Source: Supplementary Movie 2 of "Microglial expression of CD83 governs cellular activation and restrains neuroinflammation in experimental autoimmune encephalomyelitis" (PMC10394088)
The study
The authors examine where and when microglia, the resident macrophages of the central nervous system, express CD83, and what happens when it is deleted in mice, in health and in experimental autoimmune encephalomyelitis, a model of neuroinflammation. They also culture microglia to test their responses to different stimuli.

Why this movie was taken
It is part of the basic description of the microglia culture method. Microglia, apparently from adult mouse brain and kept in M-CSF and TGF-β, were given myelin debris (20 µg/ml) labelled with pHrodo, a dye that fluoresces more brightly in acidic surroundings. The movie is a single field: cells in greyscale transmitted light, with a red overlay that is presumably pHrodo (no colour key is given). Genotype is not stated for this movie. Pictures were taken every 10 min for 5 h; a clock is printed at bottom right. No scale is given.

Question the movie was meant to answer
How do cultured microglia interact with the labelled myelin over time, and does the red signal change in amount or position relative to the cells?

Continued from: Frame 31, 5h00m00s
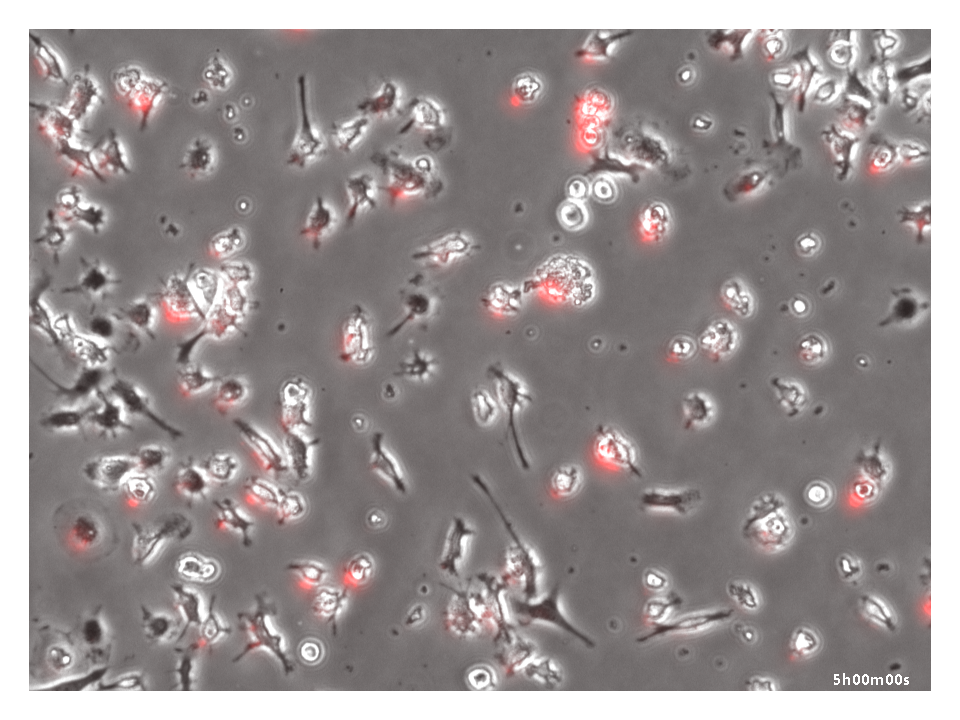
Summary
Microglia capture myelin debris by actin-driven engulfment, and V-ATPase then acidifies the phagosomes; these steps are known from other work. Here pHrodo reports only the acidic end of that route. At 0h00 the signal was weak and confined to a few clumps, and nearly all cells lacked it. By 20 min a minority of cells carried bright puncta, and by 1h00 many more did. One cell showed debris contact, then faint signal about 10 min later, then a bright centre. Meanwhile many round cells spread and extended processes.

After about 1h30 few further cells became labelled, but total pHrodo kept rising at a slower pace and reached about 1.8 times its 1h30 level by 3h40. Much of this later gain came from debris clusters already gathered on the left and near the upper edge, some from cells entering the field. New captures continued: a small clump right of centre was taken in by 1h40, a body near the upper edge was seized at 3h10 and followed by bright signal at 3h30, and two clumps vanished under one cell between 3h50 and 4h10. From 3h40 to 5h00 the total stayed level while cells retained and rearranged cargo. Supply of reachable debris, cell capacity, or a balance of gain and loss could explain the plateau.

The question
Partly answered. Microglia contact, gather and carry labelled myelin, and cell-associated pHrodo clearly rises, steeply from 0h20 to 1h30 and more slowly until 3h40. Position changes too: signal moves with cells and sometimes condenses into compact spots (1h30, 4h50). By 5h00 many cells still lack clear signal. The apparent one-sided placement is not biology: from about 1h00 the pHrodo overlay is displaced in the same direction in all parts of the field, and bright granules hide signal in the overlay. Internalisation is inferred, best where stationary clumps disappear as a cell passes and the cell then brightens; a single plane cannot separate engulfed from attached debris. Without a pH control, an uptake inhibitor or a stated genotype, true uptake rate and digestion remain unknown. The movie does not address CD83.

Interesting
First, two large debris masses behave differently. The central aggregate gains signal until about 1h20 and then hardly changes to 5h00 despite repeated visits by a labelled cell, whereas the upper granular cluster, once gathered against other cells, brightens about sevenfold between 1h30 and 5h00. The difference is clear; its cause is a guess. Cells may have enclosed one mass and not the other, or acidify a sealed space outside themselves, as macrophages do with large lipoprotein aggregates (PMC4813320) and microglia with amyloid (PMC12997214). Confocal imaging with a membrane label, a pH-insensitive myelin dye and bafilomycin would test this.

Second, neighbouring cells differ: a flat lower-left cell holds signal from 0h30 to 5h00, although its brightest spot dims by nearly half, while many others stay unlabelled. The dimming may be spreading, focus, bleaching or loss of dye. The difference between cells could be debris access or receptor and activation state. Even debris dosing, single-cell tracking and sorting labelled from unlabelled cells for RNA sequencing would distinguish these.

Third, three round cells beside the bright upper granular cluster stay unspread and unlabelled from 1h30 to 5h00, although a similar-sized inert body nearby was taken up at 3h20. If dead, they are escaping clearance, perhaps lacking "eat-me" signals; they may simply be loosely attached. Confidence is moderate for their persistence, low for its meaning. Annexin V and a viability dye would help.

